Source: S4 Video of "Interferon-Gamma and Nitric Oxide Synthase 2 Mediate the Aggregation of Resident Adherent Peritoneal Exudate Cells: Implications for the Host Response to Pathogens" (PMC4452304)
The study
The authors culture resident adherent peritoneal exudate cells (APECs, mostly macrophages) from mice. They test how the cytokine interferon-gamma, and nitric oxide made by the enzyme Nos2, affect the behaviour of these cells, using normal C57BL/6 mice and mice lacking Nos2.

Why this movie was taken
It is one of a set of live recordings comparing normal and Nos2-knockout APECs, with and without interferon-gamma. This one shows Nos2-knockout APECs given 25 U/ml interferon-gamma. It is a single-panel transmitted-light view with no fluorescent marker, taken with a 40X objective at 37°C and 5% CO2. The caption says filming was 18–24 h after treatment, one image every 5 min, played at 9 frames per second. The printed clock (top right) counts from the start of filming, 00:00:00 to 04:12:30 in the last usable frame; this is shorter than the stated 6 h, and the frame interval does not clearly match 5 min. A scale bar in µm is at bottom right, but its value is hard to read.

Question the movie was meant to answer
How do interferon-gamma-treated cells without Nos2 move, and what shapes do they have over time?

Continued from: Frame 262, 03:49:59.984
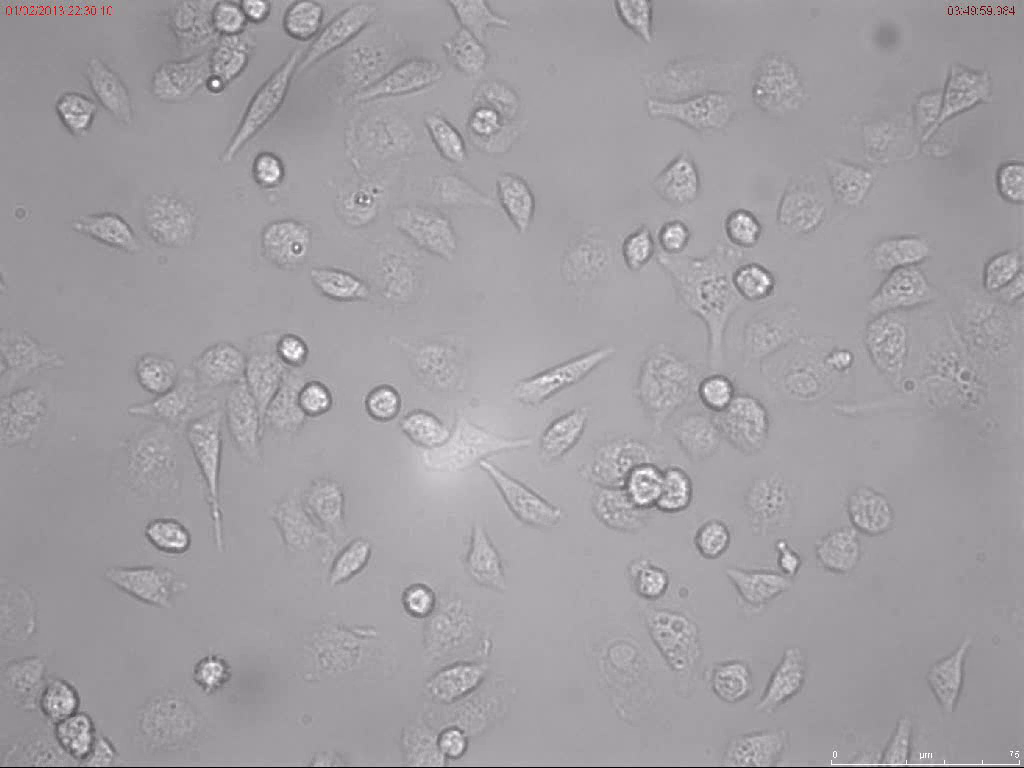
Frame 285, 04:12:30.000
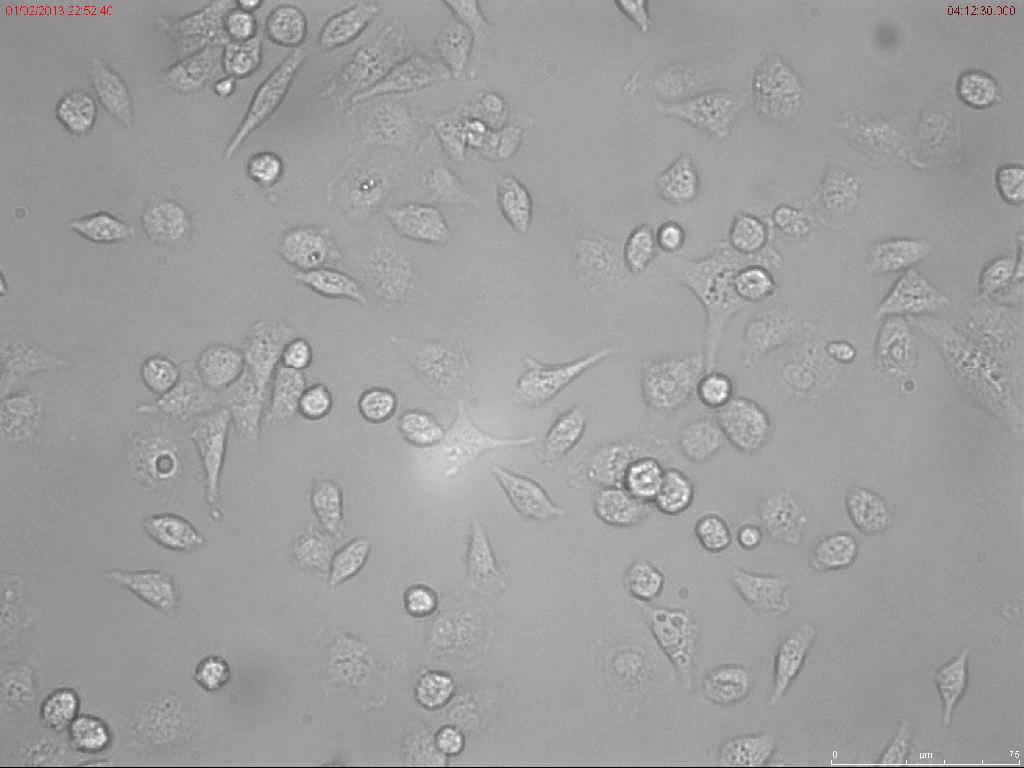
These macrophages are still converting spread into rounded forms and back, so reshaping without Nos2 continues to the end of the recording. A flat cell beside the round trio contracts into a refractile body by about 03:57, holds it for several minutes, then re-spreads from about 04:07. An angular cell near the upper right rounds up in roughly two and a half minutes and stays round. Myosin contraction and adhesion turnover probably drive both.

At the far right, the migrating, vacuole-rich macrophage withdraws its long, narrow process by about 04:05, then elongates into a broad band along another axis. By contrast, the funnel-shaped cell keeps its tail against the round cell throughout. In a lower-left flat cell, the ring-shaped inclusion carried since the start comes back into view from about 03:55 after fading, probably because it left the focal plane; it is not a new vacuole.

The lobed cell near the top shrinks to a small, bright, lobed body with macrophages pressed around it. Clearance of a dying cell is a reasonable guess, but uptake is not shown. The probable leukocyte reaches a granular macrophage, rounds up for about ten minutes, then moves off, so uptake is again unsupported. Many macrophages end near their starting places, but some have crawled tens of micrometres.

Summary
These macrophages cycle between round, spread and polarized states, probably by balancing actin protrusion, adhesion and myosin contraction. At 00:00 many are compact and round, with a few spindles. By 00:37 many have flattened into thin discs, and by 01:25 to 02:35 spindles, triangles and branched cells with long tails are more common. Polarity lasts for tens of minutes in some cells, then often collapses within two to five minutes, as at 00:47, 02:40 and 03:05. Branched cells resolve into single axes around 01:40 and 03:32, while others re-round or re-spread until 04:12. Most step-to-step movement is small, but some cells crawl far: three with recognizable inclusions end about 46, 49 and 66 µm from where they began, and a thin vacuole-rich macrophage near the right edge travels about 93 µm, mostly in the first 75 minutes at roughly 0.7 µm per minute. A smaller cell, probably another leukocyte, enters at 01:07 and can cover 37 µm in five minutes. A suspected engulfment from 02:22 separates by 03:05, fitting transient wrapping better than uptake. Interferon-gamma-treated cells can therefore remodel, polarize and sometimes migrate without Nos2.

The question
The movie answers this partly. It shows shape clearly: without Nos2, treated cells become discs, fans, spindles, triangles and branched forms, then often reverse (compare 00:00, 00:37, 01:25, 02:35 and 04:12). Movement is uneven. Compact cells that could be followed shift by a median of about 4.5 µm in 30 minutes, less than half a rounded cell's width, with no shared direction that would indicate stage drift; of a dozen followable for at least two and a half hours, about half stayed within 9 µm and half moved 19 to 48 µm. Tails often anchor while bodies advance, as at 00:47 and 02:22. Thin and crowded cells are under-represented in these figures. One field without untreated or normal cells cannot show what interferon-gamma or Nos2 loss changes. The clock also covers only about four hours, with a new image every two and a half minutes.

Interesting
First, the four macrophages with recognizable inclusions or vacuoles all travelled 46 to 93 µm, further than many neighbours. The lower-left ring fades from view after 03:07 and returns by 03:55 in the same cell. Inclusions might accompany a more motile state, or simply make movement easy to follow. Confidence is low to moderate; track nuclear-labelled cells with and without inclusions.

Second, a cell near the top rounds up and becomes lobed at about 01:30, smooths for a while, turns bumpy again, and by 04:12 is a small, bright, lobed body with macrophages pressed around it; it can be followed as one cell throughout. A second cell, at the lower left, contracts in a similar way at 02:17 but stays alone. This could be dying-cell clearance, but death and uptake are unproven. Test with annexin V, a caspase reporter and a phagosome pH dye.

Third, the fast small cell repeatedly pauses against macrophages and leaves, and another small bright body stays among macrophages near the top from 02:10. They could be lymphocytes or other leukocytes sampling contacts. I am confident of the fast cell's movement, not of either identity; label lineage markers and measure contact times.

